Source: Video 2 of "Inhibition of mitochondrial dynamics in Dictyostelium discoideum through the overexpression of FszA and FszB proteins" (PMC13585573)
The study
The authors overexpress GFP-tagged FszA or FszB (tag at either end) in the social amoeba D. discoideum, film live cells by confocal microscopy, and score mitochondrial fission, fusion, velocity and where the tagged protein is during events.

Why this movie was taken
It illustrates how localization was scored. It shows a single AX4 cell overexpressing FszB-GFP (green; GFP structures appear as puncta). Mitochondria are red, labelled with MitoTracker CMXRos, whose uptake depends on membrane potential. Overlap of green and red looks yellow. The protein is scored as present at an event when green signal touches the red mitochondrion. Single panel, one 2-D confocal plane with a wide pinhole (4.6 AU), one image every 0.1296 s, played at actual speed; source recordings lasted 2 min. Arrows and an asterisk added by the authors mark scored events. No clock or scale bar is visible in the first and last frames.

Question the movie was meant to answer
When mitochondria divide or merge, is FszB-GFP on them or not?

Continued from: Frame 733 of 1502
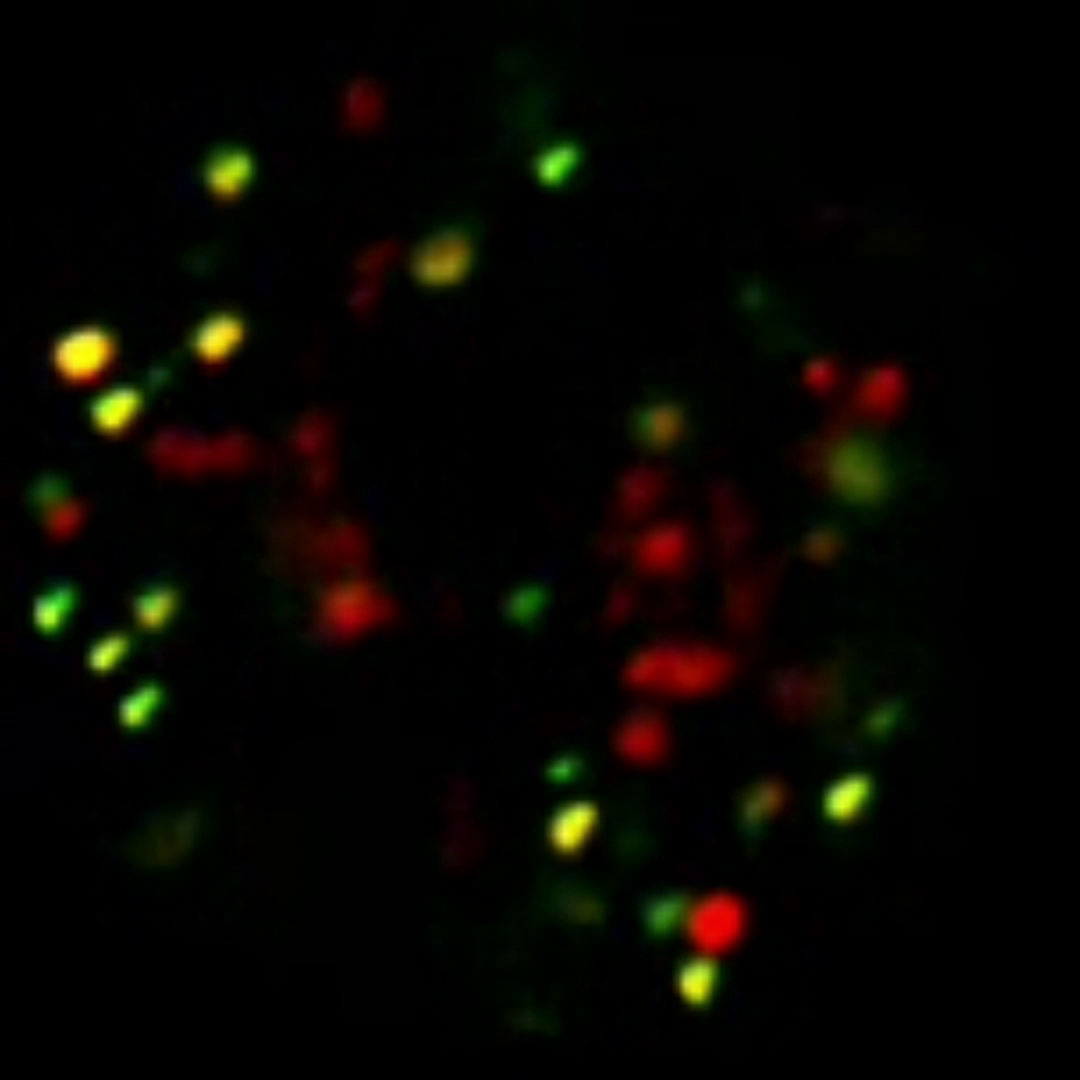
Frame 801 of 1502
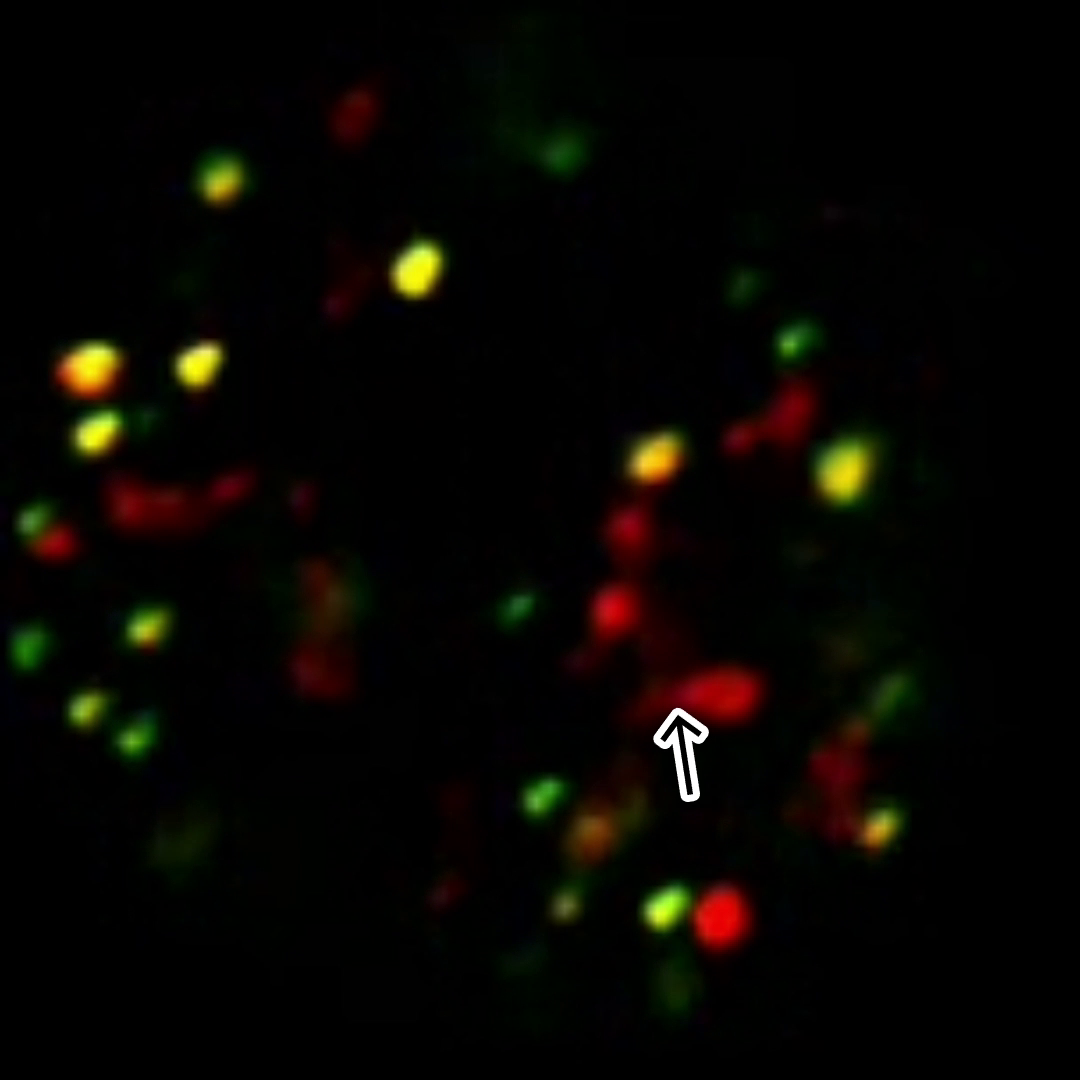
Two mitochondria without detectable FszB-GFP meet at the new arrow, captioned as fusion without FszB-GFP, and no punctum touches the contact. The elongated body and its round neighbour close their gap and look continuous within about 1 second. The junction then narrows and dims for about 0.7 seconds, before the parts appear linked again. This fits the scored fusion, followed by partial constriction. However, the smaller part fades while the larger stays bright, which could mean tilting out of the plane rather than mixing of contents, so docking remains possible.

Toward the far edge, two small FszB-negative mitochondria join through a narrow bridge, another candidate fusion. An FszB punctum is beside them only by the end.

The punctum docked on the large round mitochondrion stays throughout these 2 seconds and gains MitoTracker signal, so it is probably a polarised mitochondrion coming into focus, while the FszB-bearing body on the other side blurs and fades. The round mitochondrion gains no GFP, which argues against fusion with either. The FszB-bearing mitochondrion above the chain sharpens and extends a MitoTracker-positive tip toward the nearest FszB-negative one, without clear merger.

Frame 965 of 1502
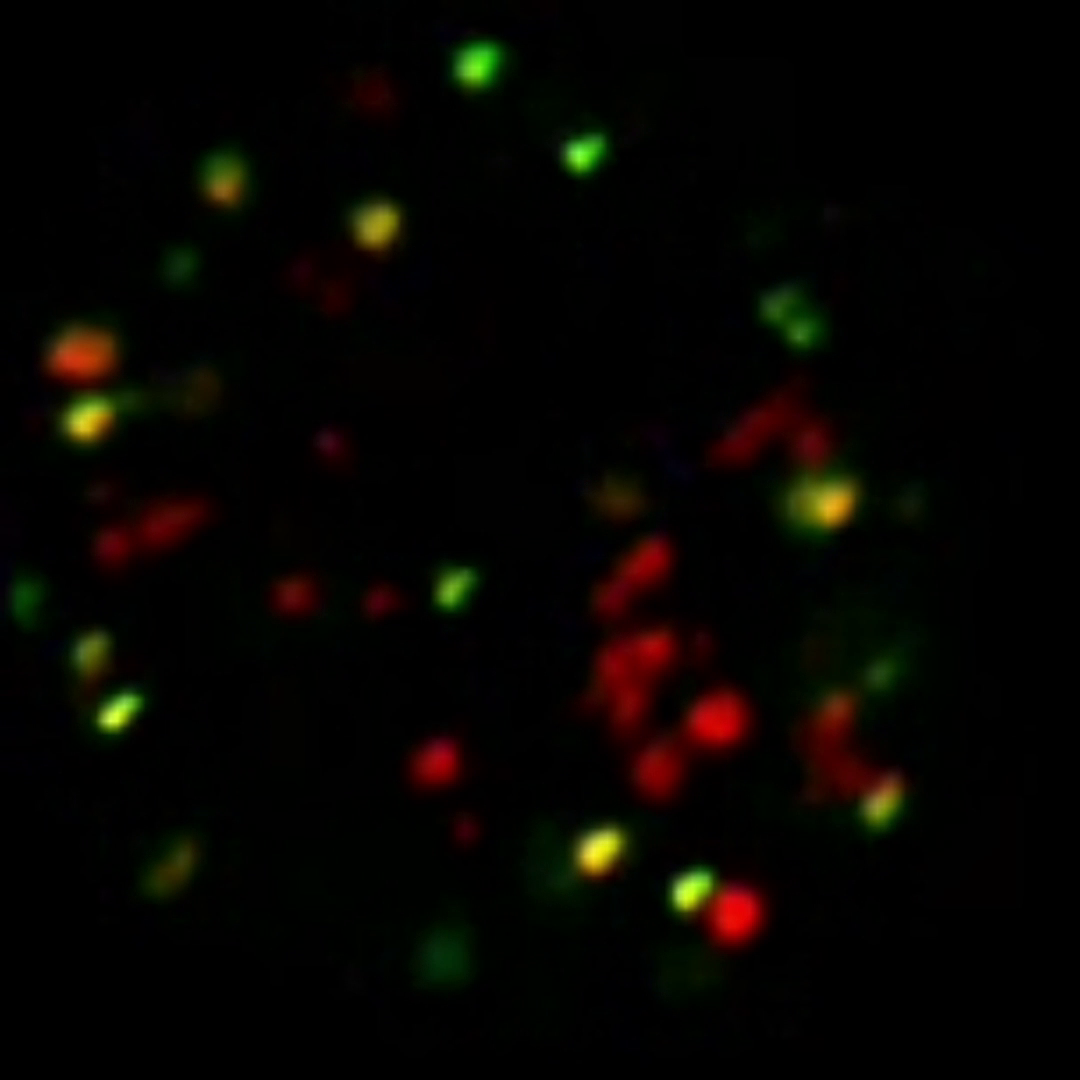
The arrowed FszB-negative pair becomes a single body, as the authors' scored fusion without FszB-GFP would produce. Within about a second the smaller part shrinks into the junction and disappears, and no departing partner is seen; the larger part brightens modestly and rounds up, with no punctum at the contact. Merger fits, but the smaller part had been fading and may have tilted out of the plane. About 2 seconds later the round product meets a dim body below through a narrow bridge, which has nearly gone by the end. Beside them, branched FszB-negative bodies gather into one irregular cluster, while the mitochondrion above stretches into a rod and then thickens, probably as forces on it change.

The FszB punctum beside the large round mitochondrion has now stayed about 8 seconds without visible GFP transfer, strengthening the case for docking.

Toward the far edge, an FszB-negative mitochondrion touches the large FszB-bearing one, whose MitoTracker becomes lopsided: a candidate contact with FszB present, or overlap. On the opposite side, a curved FszB-negative mitochondrion straightens and pinches toward a bead at one end, a possible division. Nearby, another mitochondrion again loses GFP faster than MitoTracker as two puncta elsewhere sharpen, so focus remains a likely cause.

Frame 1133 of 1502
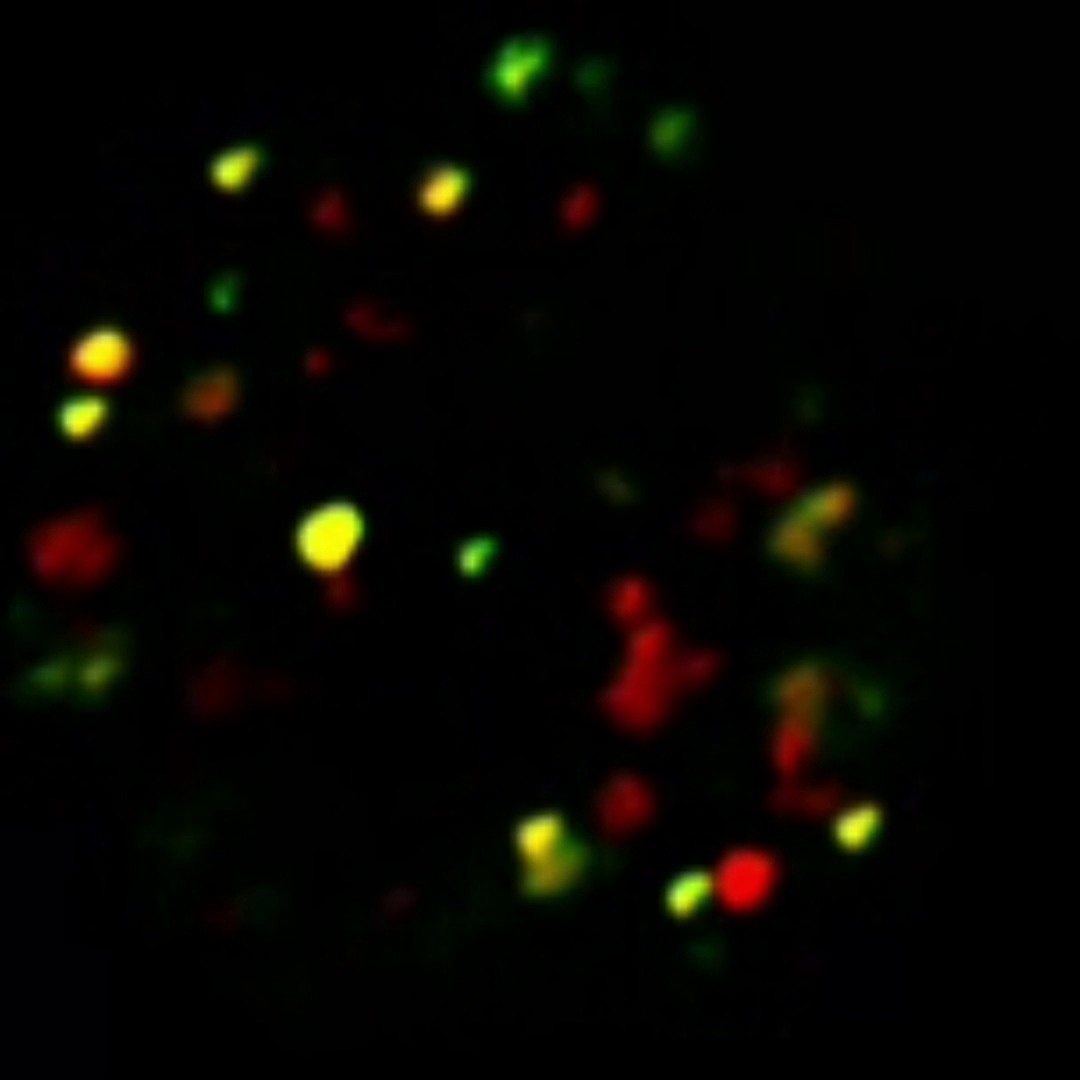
Mitochondria without detectable FszB-GFP probably fuse here: the round one leaves its lower neighbour, draws out a tip toward the irregular cluster, and within about 3 seconds joins it as one branched body. No punctum touches the junction, although stacking at different depths could look similar. Near the far edge, an FszB-bearing body meets the FszB-negative one below it and looks continuous by the end, a candidate fusion with FszB present.

Across the cell, the curved mitochondrion and its bead gather into one broad body, so the division suggested in the last note did not proceed; that body then extends and withdraws a thin arm.

The large round mitochondrion dims and recovers while its docked FszB neighbour stays bright, supporting separate organelles after about 14 seconds of contact. A large FszB-bearing mitochondrion sharpens in both signals within about 1 second, too fast for import, so it probably rose into focus. Another FszB-bearing mitochondrion becomes two-lobed, but a diffuse body already lay beside it, so division is not established.

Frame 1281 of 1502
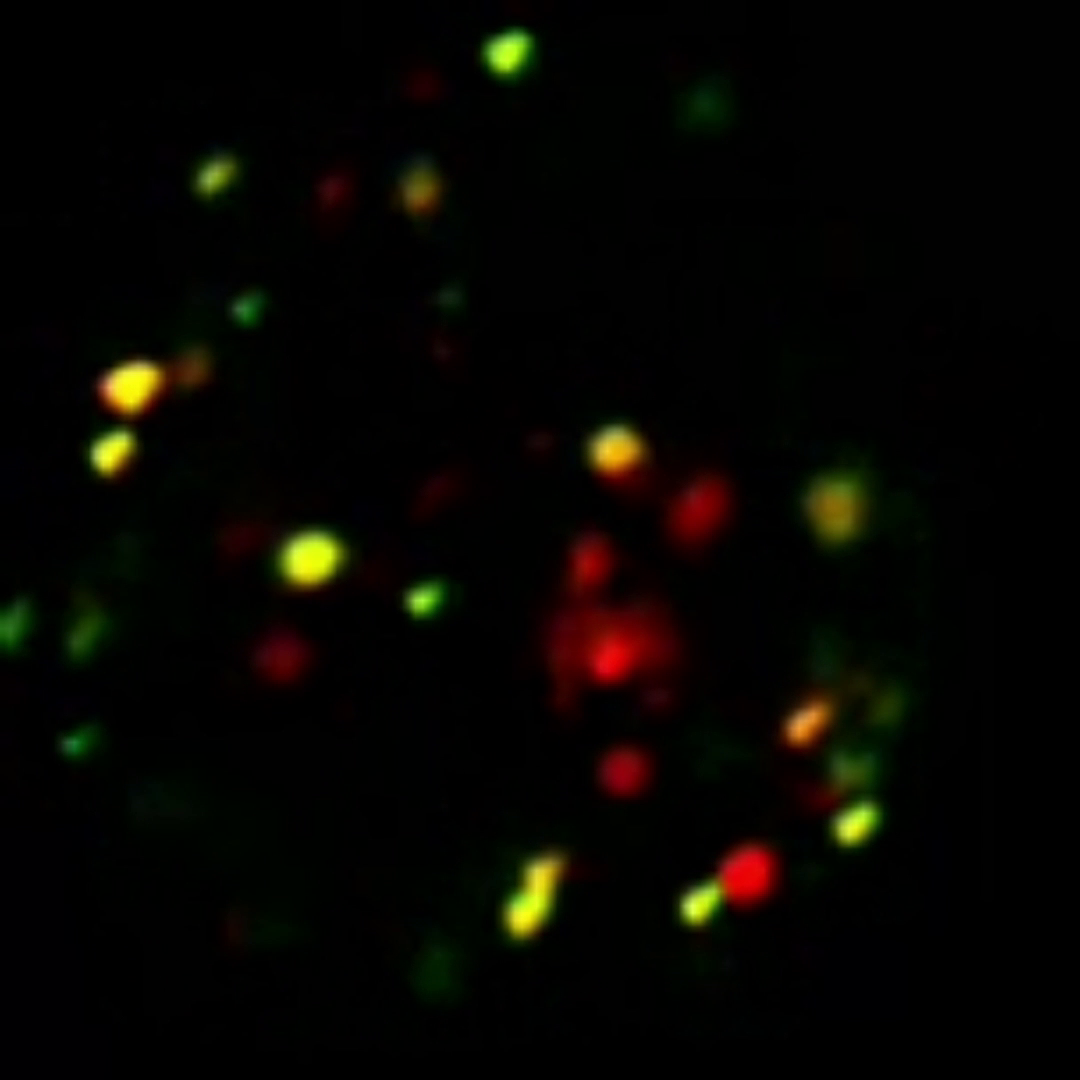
The fusion suggested in the last note does not last. The branched mitochondrion without detectable FszB-GFP first loses its side arm, and within about 1.5 seconds its upper lobes part from the elongated body below. No punctum touches that gap, so this fits transient fusion or neighbours that had only stacked. Over the next 3 seconds FszB-negative bodies crowd back into a dense cluster in which individual membranes cannot be followed.

Below it, the diffuse neighbour of the two-lobed FszB-bearing mitochondrion sharpens into a second bead. The pair then lines up and looks continuous within about 1.5 seconds, with a waist remaining: a candidate fusion with FszB present, or end-to-end docking.

Another FszB-bearing mitochondrion brightens in both signals above the cluster, probably rising into focus. Across the cell, the broad FszB-negative body elongates and fades, probably leaving the plane. The docked FszB-bearing mitochondrion reaches about 19 seconds of contact, yet GFP in its large round neighbour stays near background, which further favours tethering over fusion.

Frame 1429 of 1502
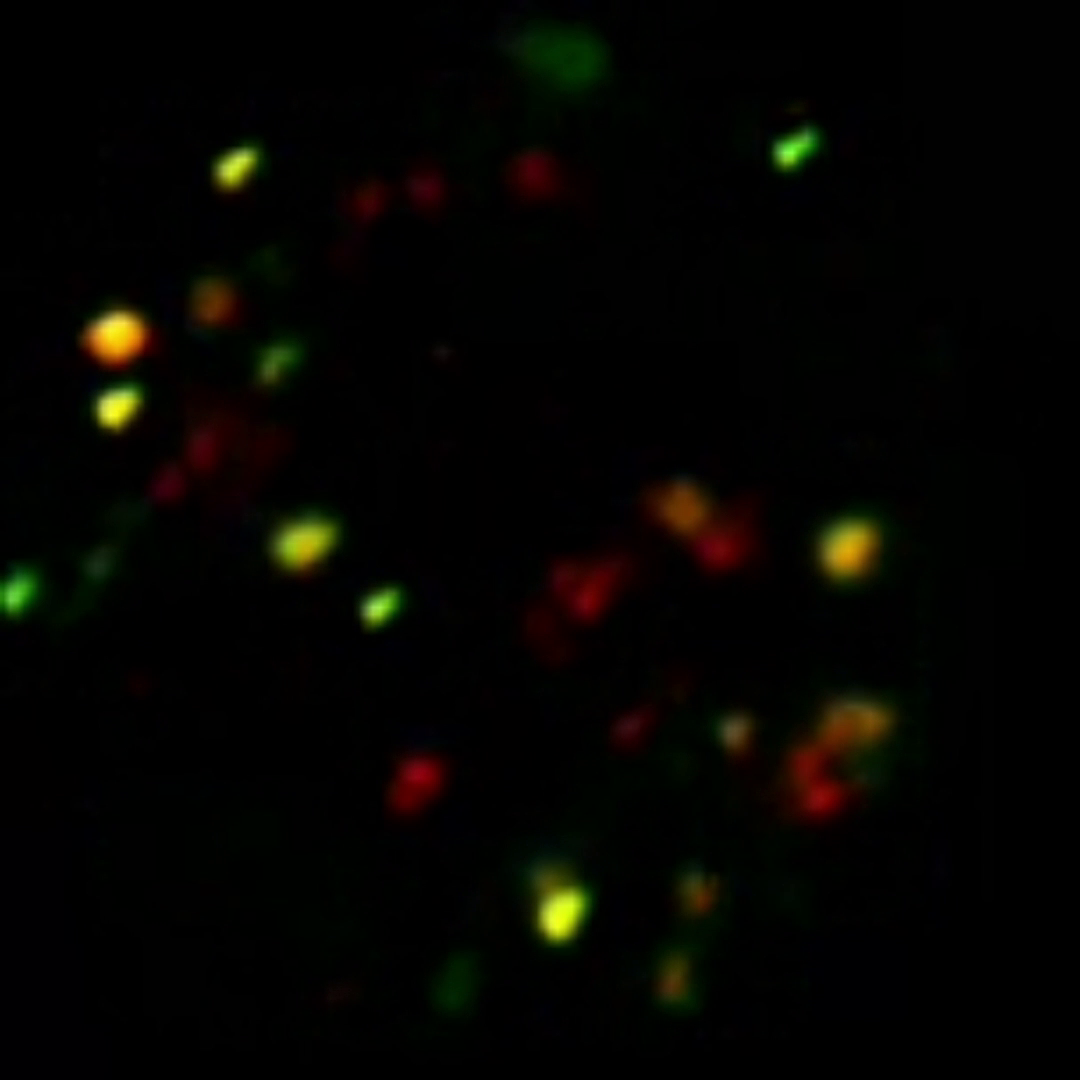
The long docking ends here after about 22 seconds. The FszB-bearing mitochondrion fades from beside the large round one, and within about 1 second more an FszB-rich, MitoTracker-positive body appears at the round one's side and replaces it. Fusion should have left one body keeping the round one's strong MitoTracker signal, so the pair more likely rolled or shifted through the plane. What remains dims soon afterwards. MitoTracker in this plane falls by about a third in the last 3 seconds, much faster than its earlier slow decline, so several mitochondria are probably leaving focus rather than losing charge together.

The dense cluster without detectable FszB-GFP loosens into separate bodies. One broad body leaves it, rounds up within about 1 second, then gives way to two small, dim pieces. No punctum touches either gap, making this a candidate division without visible FszB, but the pieces fade, as they would on leaving the plane.

The candidate fusion of the two beads below looks weaker: they keep a waist and brighten and dim independently, favouring docking. Above the cluster, an FszB-bearing mitochondrion loses most GFP while retaining MitoTracker, then regains it, again showing that absence depends on focus. Toward the edge, FszB-bearing and FszB-negative bodies gather into a curved chain, without clear merger.

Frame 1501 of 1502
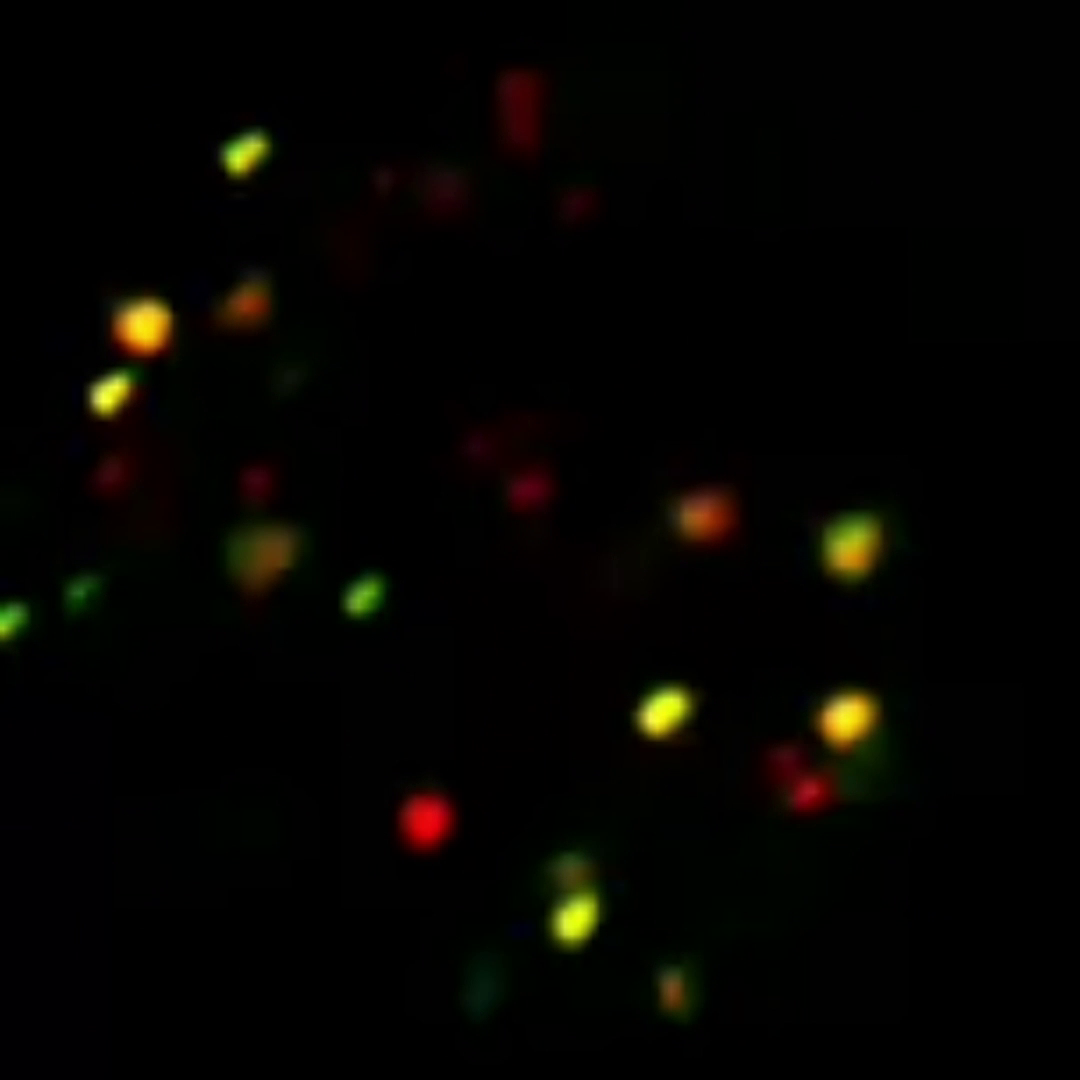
Two mitochondria above the former dense cluster, one FszB-bearing and one with little FszB-GFP, may fuse as the movie ends. The adjoining bodies become one elongated structure within about 1 to 2 seconds, then a single rounded one with weak GFP toward one side. FszB would count as present, but one partner sliding behind the other would look similar.

In the chain near the edge, the FszB-bearing mitochondrion instead rounds up as its FszB-negative neighbours shrink back into two lobes, so no merger follows. A two-lobed FszB-negative mitochondrion becomes one bright sphere within about 1.5 seconds, probably by its own rounding.

Between these, a diffuse FszB-bearing body sharpens in both signals over about 1.5 seconds, while an FszB-rich, MitoTracker-poor punctum fades out elsewhere; both probably crossed the focal plane.

Overall, the authors marked one fusion and one fission with FszB-GFP and one of each without it. Visible FszB is therefore not required at every event they scored, although hidden foci could still have been present.

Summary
*Dictyostelium* mitochondria move, touch, divide and fuse, which redistributes contents and sets organelle number. Each image is held for about 3.9 file frames, so the 1502 frames contain about 385 images and last about 50 s (one file frame is about 0.033 s), a clip from a 2-min recording.

From the start, overexpressed FszB-GFP sits in compact puncta and on a subset of mitochondria; roughly 40–50% of the MitoTracker-positive area carries GFP through most of the clip. The authors marked four events. An FszB-bearing pair joins at about 9 s (scored as fusion with FszB), then separates by 13 s. A mitochondrion without detectable FszB thins to a strand and breaks at about 19 s (fission without FszB). An FszB-bearing assembly comes apart at about 21–22 s (fission with FszB). Two FszB-negative mitochondria join at about 25 s, and the smaller disappears by 27 s, leaving one rounded body (fusion without FszB). An FszB-bearing body also stays beside a large round mitochondrion for about 22 s.

Most other joins last only a second or two. Many signal changes probably reflect movement through the focal plane, so membrane merger and fission remain inferred. Published rates for FszB-GFP cells, about 0.3 fissions and 0.4 fusions per minute (PMC7016976), also suggest that most unmarked contacts were not completed events.

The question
The movie answers partly: FszB-GFP is on the mitochondria at some scored events and not at others. It is present at the asterisked fusion (frames 261–389) and the second arrow's fission (541–682). It is not detectable at the white-arrowed fission (541–589), where the strand's GFP stays near background, or at the outlined-arrow fusion (775–808). Visible FszB is therefore not necessary at every scored event. These exceptions may be rare: the same group earlier scored FszB-GFP at 100% of fusions and 90% of fissions (PMC7016976). I saw no clear new FszB focus assemble at a constriction before it broke. One cell with four chosen examples cannot show how often FszB is present. Foci leaving focus make absence uncertain, overlap can mimic presence, and neither shows whether FszB acts in these events.

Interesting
1. FszB-GFP stays confined to a subset of bodies despite repeated contacts. It may form immobile assemblies, or true mixing may be rare; fifty seconds is also short, and overexpression could exaggerate this. Confidence in the pattern is moderate, in the cause low. FRAP, a photoactivatable matrix marker and endogenous tagging would test it.

2. FszB-bearing bodies are mostly compact, whereas elongated or branched mitochondria usually lack detectable FszB. FszB might restrict remodelling, or compact mitochondria might retain it; some MitoTracker-poor puncta may instead be aggregates. Confidence is low: about 80% of elongated puncta tilt within the same 30 degrees, and GFP is shifted from MitoTracker by about 5% of a punctum's width in nearly the same direction, which suggests optical distortion or channel misalignment. Bead calibration, inducible expression, fast 3-D imaging and immuno-electron microscopy would help.

3. One FszB-bearing body stayed beside a round mitochondrion for about 22 s at a nearly constant distance, while GFP in the round one stayed below about 5% of the punctum's. This could mean tethering without fusion, or crowding. Confidence is moderate for prolonged proximity, low for tethering. Volumetric imaging, matrix photoactivation and cytoskeletal disruption could distinguish these, compared with FszB-negative pairs.

